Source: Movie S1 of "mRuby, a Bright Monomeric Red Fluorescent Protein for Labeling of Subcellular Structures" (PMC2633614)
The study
The authors engineer a monomeric red fluorescent protein from eqFP611, a tetrameric protein of the sea anemone Entacmaea quadricolor, and test it as a marker in cultured mammalian cells. They also use versions of it to follow peroxisomes during cell division.

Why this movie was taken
It follows living HEK293 cells (human cell line) expressing an early monomeric eqFP611 variant, made before the final mRuby. This variant still has the original C-terminal tail of eqFP611, which acts as a peroxisomal targeting signal, so its red fluorescence is used here to label peroxisomes. Single panel, one fluorescence channel shown in grey; no marker for chromosomes, spindle or cell outline is mentioned. No drug treatment is mentioned. Movie S2 has the same caption. The file has 125 frames; the frame interval, total duration, scale and exact microscope settings for this movie are not stated, and no clock or scale bar is visible in the first and last frames.

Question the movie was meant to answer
How are the labelled peroxisomes distributed in a HEK293 cell as it goes through mitosis?

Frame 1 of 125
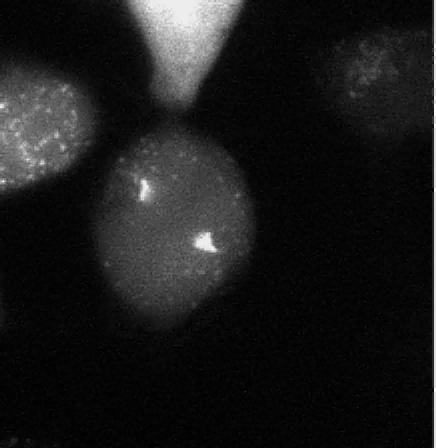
Peroxisomes are single-membrane organelles that oxidise fatty acids and handle hydrogen peroxide. They import folded matrix proteins from the cytosol, typically when the receptor PEX5 recognises a C-terminal signal. The reporter's eqFP611 tail uses such a signal, so puncta report peroxisomes, while the diffuse haze is probably protein not yet imported. In interphase mammalian cells, peroxisomes are scattered and move partly along microtubules. At division they cannot be made afresh quickly, so each daughter must inherit some, either by chance through dispersal or by association with the spindle. The movie tests which pattern HEK293 cells show.

The central cell is rounded and probably already in mitosis. Much of its peroxisomal signal is concentrated in two compact clusters well inside the cell, with fainter single puncta scattered mainly toward the periphery. The paired clusters suggest peroxisomes gathered near two spindle poles, as reported in some other mitotic cells, but without a spindle or chromosome marker, chance aggregates remain possible. The even haze does not prove nuclear envelope breakdown, because a small monomer can also enter nuclei. The neighbour to the left carries many dispersed puncta, consistent with interphase. The very bright cell above shows no resolvable puncta, perhaps because high expression has outrun import or hides them.

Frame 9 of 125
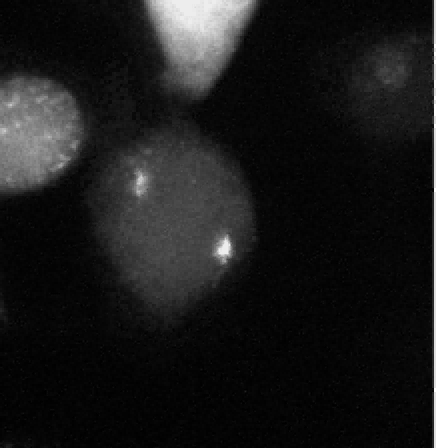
The two peroxisome clusters now separate, as they would if they ride on the poles of an elongating spindle, so this is probably anaphase onset. Their spacing holds nearly steady through about frame 6, then grows to roughly a third more than at the start by frame 9. This switch from stasis to directed separation argues against passive aggregates. The lower-right cluster does most of the travelling, ending close to the cortex, while its partner shifts only slightly outward. In other animal cells, sliding of midzone microtubules and dynein pulling from the cortex drive poles apart; uneven cortical pull could explain the asymmetry here. A spindle tilting or being repositioned could also contribute.

The cell becomes more angular, but no clear furrow has formed. Its scattered puncta grow harder to see, but the interphase neighbour's puncta blur as well, so focus drift, not recruitment to the clusters, probably explains this. Bleaching is a weak explanation, because the dividing cell's haze falls by less than a tenth and the neighbour's does not fall.

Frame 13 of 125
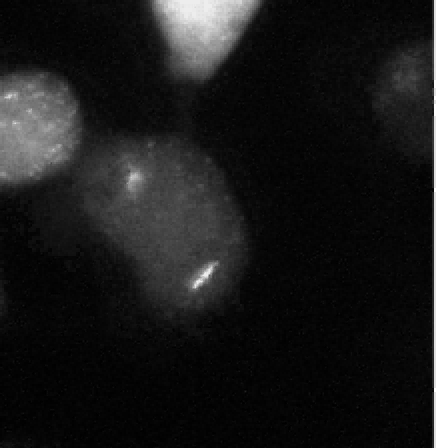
The dividing cell now lengthens along the line joining its two peroxisome clusters, and its lower-left flank bends inward by frames 12–13, about midway between them. This is probably the start of a furrow, one-sided so far, since the opposite flank stays convex. The clusters separate only about a tenth further while their axis swings by roughly 15°, so spindle rotation probably accounts for much of the lower cluster's travel along the cortex.

That cluster also reshapes from a compact mass into a narrow bar nearly perpendicular to the axis. Peroxisomes held around a pole could be squeezed into a layer between arriving chromosomes and the cortex, though an edge-on disc or an elongated organelle could look similar. The partner cluster stays compact but softens, probably leaving focus.

A few peripheral puncta are visible again, which weakens the idea that all scattered peroxisomes joined the clusters: inheritance may combine polar clustering with dispersal.

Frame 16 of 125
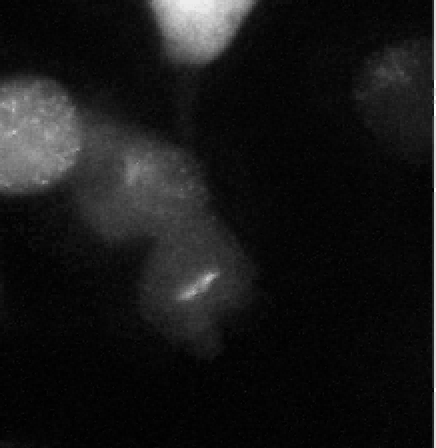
The cell is now in cytokinesis. Its furrow cuts inward between the two peroxisome clusters, mostly from the lower-left flank, narrowing the waist by roughly a third while the opposite flank only flattens. Such one-sided ingression is common in other animal cells and reflects an actomyosin ring contracting unevenly. Rounded lobes swell from the lower pole by frame 15, and one has largely withdrawn a frame later. These are probably polar blebs, which in other cells release pressure as the ring contracts. A dim lobe at the opposite pole may be another.

Cluster spacing grows by about another tenth, leaving one cluster on each side of the furrow. The lower bar lengthens by about a third and no longer lies close to the polar cortex, weakening my idea of squeezing against it. Its peroxisomes may instead be spreading along the unlabelled chromosome mass. The upper cluster becomes more diffuse, through loosening or defocus. Separate puncta persist in the upper daughter, supporting mixed inheritance.

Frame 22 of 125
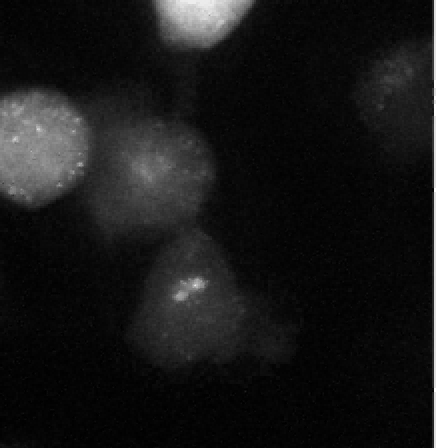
The furrow closes quickly, and both flanks are indented by frame 17. By frame 22 the daughters meet only at a narrow neck, each holding one peroxisome cluster. A thin intercellular bridge probably persists, but this marker cannot show whether abscission has happened. Cluster spacing no longer increases, so spindle elongation has probably finished.

The lower daughter's bar shortens by about a quarter and thickens into several bright clumps. This argues against a single elongated organelle and favours a row or sheet of peroxisomes regrouping, perhaps around the centrosome as spindle microtubules reorganise. Rotation of an edge-on sheet could contribute. The upper cluster stays diffuse, and separate puncta persist near its daughter's cortex, so polar clustering still looks combined with dispersal.

Lobes swell and retract repeatedly at the lower daughter's far side. The upper daughter blebs too, at different places on its cortex: one lobe appears at frame 18 and others toward the interphase neighbour at frames 20–21. Blebbing in both daughters, away from the furrow, supports contractile pressure pushing cytoplasm through weak spots in the cortex.

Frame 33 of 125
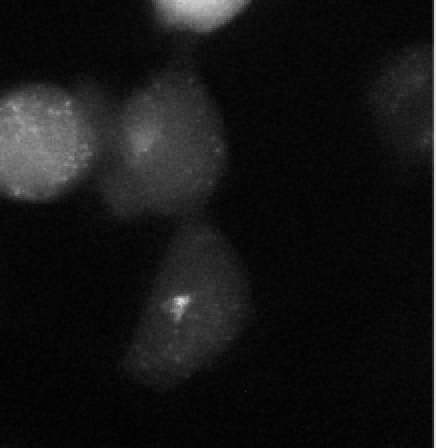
The daughters now calm their cortex and begin to change shape, probably leaving cytokinesis and starting to re-spread. The lower daughter's large bleb has mostly retracted by frame 26, and its outline is smooth and elongated by frame 33, as expected when cortical tension falls after ring closure. The upper daughter's top reaches up along the thin strand that has linked it to the bright cell above, which may be a retraction fibre guiding its re-spreading. The sisters still touch at a narrow point, where an intercellular bridge could remain.

Cluster spacing grows again, by about a third, mostly because of the lower daughter. Its cluster nearly doubles its distance from the contact while the cell lengthens by about 30%; the upper cluster's distance changes little, as the contact itself moves up with the upper daughter. With the furrow closed, spindle elongation is an unlikely cause; elongation of the lower daughter, nuclear repositioning or centrosome migration could contribute.

The lower bar steadily contracts into a compact wedge, favouring peroxisome regrouping around a microtubule-organising centre, although a turning sheet could look similar. Discrete puncta become visible in that daughter's distal cytoplasm. They may be peroxisomes leaving the cluster or inherited ones coming into focus, but both daughters now show clustered and dispersed peroxisomes.

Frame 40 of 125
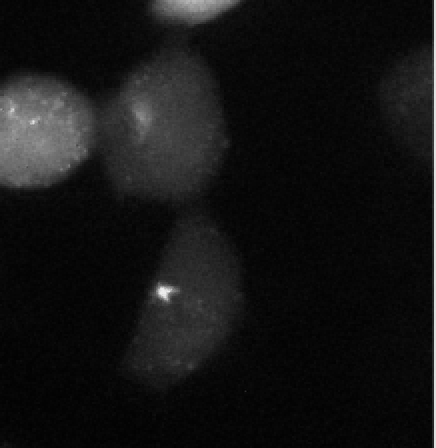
The daughters hold their peroxisomes in an asymmetric early post-mitotic arrangement, with no sign yet of the clusters dispersing. In the lower daughter, the cluster shifts sideways, roughly halving its distance to the nearest lateral cortex, mostly by frame 38. Its distance from the daughters' contact barely changes, and cluster spacing grows only slightly further, levelling off from about frame 35. This suggests that the cluster moves within its own cell, perhaps because the centrosome is being repositioned or a re-forming nucleus displaces it; neither is labelled.

That cluster also gathers into a brighter core with short projections, as expected if peroxisomes converge along microtubules toward an organising centre, probably by dynein, although better focus could add to the effect. The upper cluster sharpens into a narrow streak, so some of its earlier diffuseness was probably defocus rather than loosening.

Separate puncta remain in the lower daughter's distal cytoplasm and near the upper daughter's cortex, so a dispersed pool persists beside the clusters. The upper daughter's lower flank rounds as its lobe withdraws, consistent with a quieter cortex.

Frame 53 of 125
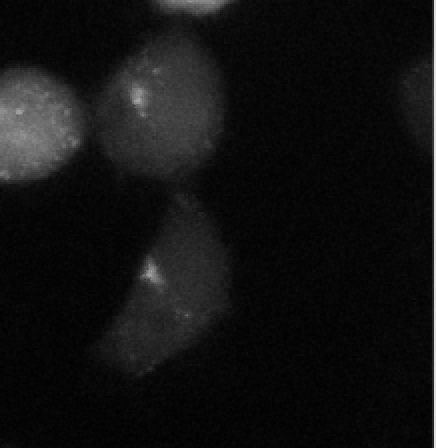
The lower daughter's peroxisomes begin to loosen from their compact focus while the cell re-spreads. Through frame 44 its cluster stays compact, then opens into a dimmer triangle, with one arm along the nearby cortex and another reaching inward by frames 51–53. This is the first hint of redistribution, probably by motor transport along interphase microtubules, although reorientation or defocus could contribute. General bleaching is a poor explanation, because the upper cluster brightens and resolves into a core with small satellites. That may be regrouping or simply better focus.

Cluster spacing and the lower cluster's distance from the daughters' contact hardly change, so the cores remain anchored, perhaps at centrosomes beside unlabelled nuclei.

The lower daughter gains an angular corner and a tapering distal extension, consistent with renewed adhesion and actin-driven spreading, while its sister stays rounded. Separate puncta persist in both, some now in the lower daughter's tip near the contact, but they cannot be traced back to the clusters.

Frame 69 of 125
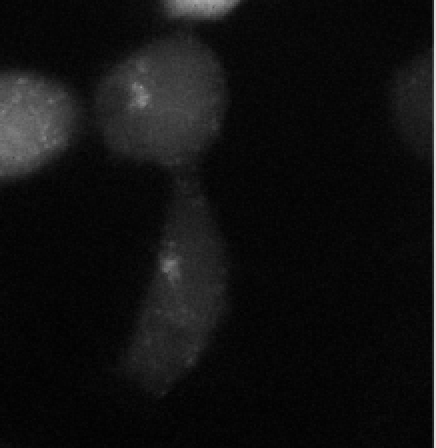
Both daughters now loosen their peroxisome clusters, though neither disperses its cluster fully. The upper cluster's bright core breaks into several separable puncta with satellites toward the far cortex, so regrouping no longer looks likely for its earlier brightening; better focus fits more. The lower cluster opens into small puncta by frame 61, blurs briefly, and ends as a dimmer core with a short trail toward the contact. Bleaching could dim the cores but would not break them up. Peroxisomes are probably being released from a tight pericentrosomal focus, perhaps as outward, kinesin-driven runs increasingly balance dynein.

Cluster spacing stays nearly constant, so the cores remain anchored. The lower cluster moves with its neighbouring cortex as that flank draws inward.

The lower daughter loses its angular corner and becomes narrower and longer, favouring polarised elongation over broad spreading. Puncta persist in its tip beside the contact, and others line its distal cortex. The contact remains, but exchange or abscission cannot be judged.

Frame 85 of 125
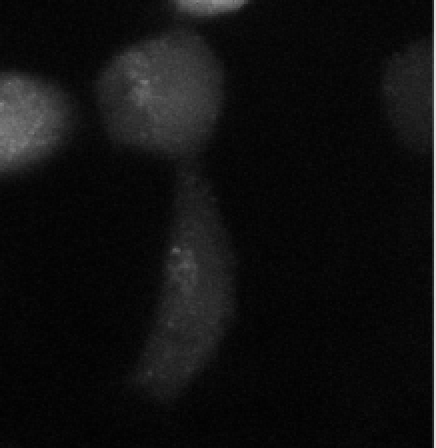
Both daughters continue to unpack their inherited peroxisome clusters, the lower one now more convincingly. Its cluster stays compact until about frame 74, then opens into a wider, dimmer group of separate puncta around a darker centre by frame 85. Defocus would blur the puncta rather than resolve them, so peroxisomes are probably spreading from a tight focus, perhaps as interphase microtubules allow more outward transport. The darker centre could be the centrosomal region or Golgi, but neither is labelled.

The upper cluster stretches into a string of puncta by frame 77, then becomes fainter and more diffuse. The interphase neighbour's puncta also soften, so focus contributes there. The string borders a smoother, slightly brighter part of the cell, possibly a re-formed nucleus containing unimported reporter.

Both groups remain near their earlier sites and cluster spacing changes little, so this is local loosening, not yet an interphase-like scatter. The lower daughter stays elongated, with isolated distal puncta, while its sister remains rounded; they still touch.

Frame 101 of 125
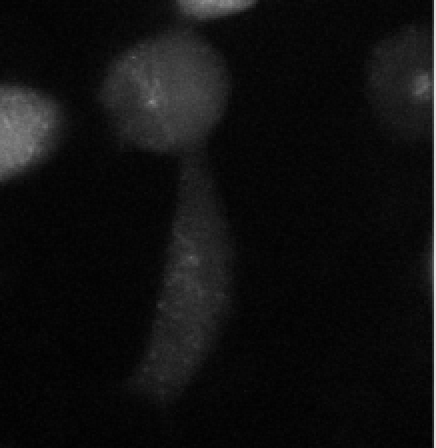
The two daughters now diverge: the elongated lower one loosens its peroxisome cluster much further, while its rounded sister keeps a focus. In the lower daughter the group is still distinct through about frame 93, then opens by frames 96–98 into short chains and small puncta along much of the cell, with one brighter remnant near the old site. The share of its punctate signal lying near that site falls from about 40% to about a third by frame 101, so this is substantial but incomplete dispersal. Growing interphase microtubules along the elongated cell probably carry peroxisomes outward, though some could have come into focus.

The upper cluster re-sharpens into a bright point with strings of puncta fanning toward the cortex, so its earlier faintness was mostly defocus. This layout fits peroxisomes on microtubules radiating from a centrosome beside the putative nucleus. Dispersal may therefore follow re-spreading, but one pair cannot establish that.

A dim neighbour at the edge of the field, which held a loose patch of peroxisomes when the movie began, now looks rounder and shows a compact, bright cluster. It may be approaching mitosis, but only part of it is in view, so it cannot tell whether such clustering is specific to division.

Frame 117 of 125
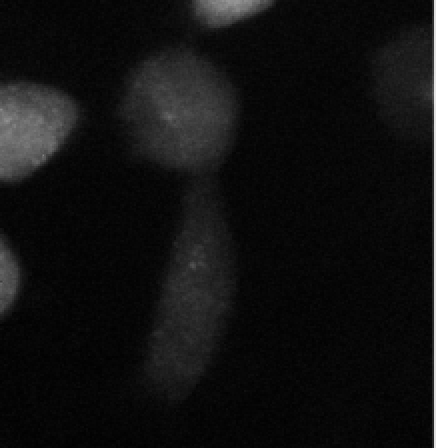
The sisters still keep small peroxisome foci near their earlier sites, so dispersal remains incomplete in both. In the rounded upper daughter, strings of puncta still fan toward the cortex through about frame 106, then fade, leaving a small bright point beside the putative nucleus by frames 114–117. Such a persistent core fits peroxisomes held near a centrosome by dynein, while the others may have spread. Defocus could also hide the dimmer ones, because the interphase neighbour's puncta soften too; bleaching is a weaker explanation, since the cell's haze hardly dims.

In the elongated daughter, the brighter remnant resolves into a few neighbouring puncta, while the scattered population becomes harder to see. A local group therefore survives the loosening of the cluster.

The upper daughter shifts toward its sister, which shortens by roughly a tenth, and the two foci come correspondingly closer. Continued adhesion or a residual bridge could couple them, but abscission cannot be judged.

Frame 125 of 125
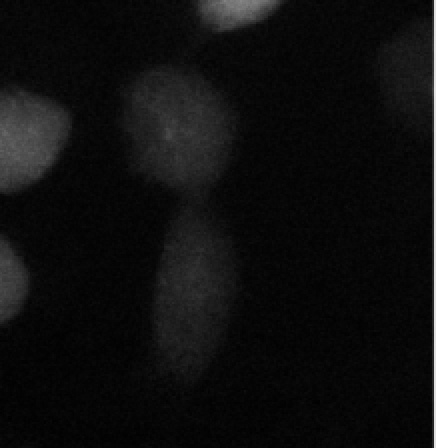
The elongated daughter draws in and rounds up while still touching its sister. It shortens by nearly a quarter, mostly after frame 118, from both its distal end and its tapered neck, and broadens slightly in the middle as the upper daughter moves closer. Reduced adhesion with cortical contraction could explain this, so its earlier elongation was not lasting spreading; abscission remains unresolved.

Its last local peroxisome group appears to loosen: the tight puncta of frame 118 give way by frames 120–121 to separate puncta near both flanks and farther distally. This supports a surviving dispersed pool, hidden rather than lost at frame 117. Almost none are resolvable by frame 125, but the interphase neighbour's puncta blur too, and neighbouring cells all dim together after frame 121. That is too abrupt for bleaching, so a focus or illumination change fits better than peroxisome loss. The upper daughter keeps a faint central focus, probably pericentrosomal.

Overall, the movie supports mixed inheritance: paired clusters, probably polar, partition one to each daughter alongside scattered peroxisomes, then unpack slowly and unequally. Without a spindle marker, pole attachment remains an inference.

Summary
Peroxisomes cannot be quickly made afresh at division, so each daughter must inherit some. The imported reporter marks them as puncta, while the haze is probably unimported protein. Times are frame numbers, because the interval is unknown.

At frame 1 the rounded cell holds two compact peroxisome clusters plus scattered puncta. The clusters stay nearly still until about frame 6, then separate, probably with the poles of an anaphase spindle. A furrow begins at frames 12–13, cuts between them by frame 16 and leaves a narrow neck by frame 22, while both daughters bleb. Spacing pauses, then grows again until about frame 35, mostly because the lower daughter elongates and its cluster moves away from the contact; spindle elongation is then an unlikely cause.

The lower cluster spreads into a bar (frames 12–16), recompacts by frame 40, then loosens from about frame 51 and largely breaks up by frames 96–98, though a small group outlasts this. The rounded sister keeps a faint focus to the end. The daughters still touch; abscission cannot be judged.

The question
The movie answers this partly. It clearly shows that this cell's peroxisomes are not evenly scattered: two bright clusters are present at frame 1, holding roughly 70–80% of the punctate signal resolvable in that focal plane. They separate by frame 9 and lie on opposite sides of the furrow at frames 16–22, one per daughter. Separate puncta at frames 1, 16 and 40 show that a dispersed pool persists alongside them, so inheritance looks mixed. Companion movie S2 repeats this in a second dividing cell: two clusters and scattered puncta, steady spacing to about frame 10, then separation into the two daughters. Attachment to spindle poles is inferred from this paired, directed separation, since spindle and chromosomes are unlabelled; polar clustering in mitosis is described in other cells (PMC6664238, PMC12033372). The true share in each pool is uncertain because out-of-focus and dim peroxisomes are missed and the brightest pixels saturate. Late dispersal (frames 85–125) is only partly resolved, and metaphase cannot be confirmed.

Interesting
First, the lower cluster becomes a bar across the division axis (frames 12–16), then recompacts by frame 40. In S2 the clusters also become bars across the axis as they separate (about frames 14–18), so this is not peculiar to one cell. Peroxisomes may spread along the chromosome mass and regather at a centrosome. The shape change is clear; the cause is uncertain, and a turning sheet could look similar. Three-dimensional imaging with labelled DNA and centrosomes would test this.

Second, clustered and scattered peroxisomes coexist through division. They may differ in dynein or microtubule attachment, or clumping may reflect the expressed reporter. In S2 another cell's scattered peroxisomes gather into two groups at about frames 76–88 as the cell contracts, which suggests regulated gathering, probably on entering mitosis, more than permanent clumps. Coexistence is fairly certain, the cause is not. Staining endogenous PEX14 in untransfected cells, then inhibiting dynein acutely, would separate these.

Third, the elongated daughter loosens its cluster more than its rounded sister (frames 85–125). Cell shape and microtubule layout may govern dispersal. Confidence is low: one pair, with drifting focus. Sisters on adhesive micropatterns, with photoactivatable peroxisomes and labelled microtubules, would test it.

